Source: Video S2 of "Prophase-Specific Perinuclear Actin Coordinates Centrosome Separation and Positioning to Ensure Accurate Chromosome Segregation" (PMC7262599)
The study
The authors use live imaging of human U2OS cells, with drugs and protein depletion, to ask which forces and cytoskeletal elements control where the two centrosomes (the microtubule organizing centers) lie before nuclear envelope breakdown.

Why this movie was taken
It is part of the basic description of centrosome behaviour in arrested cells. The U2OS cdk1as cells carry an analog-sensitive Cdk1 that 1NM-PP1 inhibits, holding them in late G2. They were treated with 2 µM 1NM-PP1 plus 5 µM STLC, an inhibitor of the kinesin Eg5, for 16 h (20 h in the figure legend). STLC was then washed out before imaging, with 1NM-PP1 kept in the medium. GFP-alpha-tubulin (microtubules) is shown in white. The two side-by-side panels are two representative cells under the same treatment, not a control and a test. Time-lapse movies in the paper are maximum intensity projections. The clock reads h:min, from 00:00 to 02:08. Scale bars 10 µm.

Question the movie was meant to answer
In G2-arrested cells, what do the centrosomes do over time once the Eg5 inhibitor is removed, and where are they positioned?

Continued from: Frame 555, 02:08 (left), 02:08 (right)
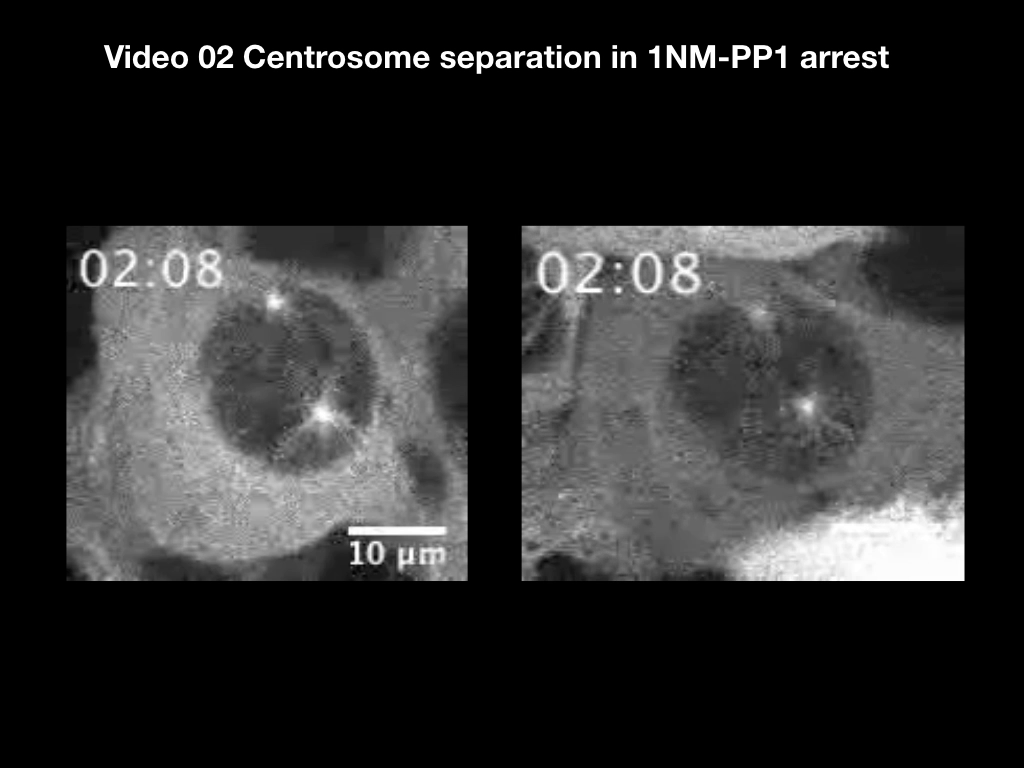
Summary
In these G2-arrested cells, each duplicated centrosome nucleates a microtubule aster beside an intact nucleus. Eg5 is known to slide antiparallel microtubules between asters apart, while nuclear-envelope dynein is known to keep centrosomes close to the nucleus, including in U2OS cells before mitosis (PMC2850381).

At 00:00 each cell has essentially one centrosomal site. The left cell's pair stays together until about 00:38, splits at 00:40, reaches 8.6 µm by 01:00 and 12 µm by 01:16. It then fluctuates between about 10.5 and 13 µm while its axis turns, ending near 12.5 µm. The right cell's pair is visible as two foci 1.5–2 µm apart from 00:02, begins to separate at about 00:24, reaches about 8.4 µm by 01:00, pauses until about 01:22, reaches 10.5 µm by 01:46 and holds 10–11 µm until a single lower reading, 9.6 µm, at 02:08. All distances are projected.

Tubulin linking the foci early fits Eg5 sliding, and later persistence at the nucleus fits tethering, but neither motor is seen directly. Tubulin exclusion from the nucleus persists, so neither cell enters mitosis.

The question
After Eg5 inhibitor washout, the centrosomes separate within the first hour, then remain apart and mobile. They stay on the nucleus, at its rim or over its upper or lower face, without moving to the cell edge.

The movie answers what happens and where clearly for these two cells. Compare 00:00 with 01:00 and 02:08 on the left, and 00:10 with 01:12 and 02:08 on the right. It answers the mechanism only partly: no cell kept in STLC is shown here, so Eg5's role is inferred, and dynein and actin are untested. The paper's companion movie of centrosome congression after Eg5 inhibition supports the inference from the other direction: in one arrested cell, separated centrosomes come back together from about 14 to 2 µm in under an hour. Projection hides height, so true spacing and contact with the envelope are uncertain, and two cells cannot show how general this is.

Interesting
First, both nuclei change outline before the centrosomes separate, and the right cell's pair sits at the inner end of a tubulin-lined cleft from 00:02 to 00:10. Centrosomal microtubules may indent the envelope and hold the pair there. I am moderately sure of the fold, but unsure of its cause, and a focus shift probably adds to the sudden change. Imaging lamin in 3D while depleting envelope dynein adaptors such as BicD2 would test this.

Second, sister asters differ in brightness, but not in a fixed way. The left cell's sisters swap: one is dimmer at 01:08–01:20, brighter at 01:26–01:36 and dimmer again at the end. The right cell's are similar until the second hour, when one brightens as the other stays at the rim. Changing nucleation or focus fits this better than a fixed difference between older and younger centrosome. My confidence is low. Volumetric imaging with γ-tubulin and a mother-centriole marker would help.

Third, separation is uneven: the cells start about 15 minutes apart, the right pair pauses, and both pairs shift position over the nucleus. Microtubule overlaps may be lost and rebuilt while dynein or actin moves or restrains the asters. In the left cell the fastest step comes just as the tubulin link fades. I am fairly sure of the pauses, less of the cause. Tracking centrosomes in 3D against nuclear landmarks, with STLC re-added or dynein or actin inhibited mid-separation, would test it.

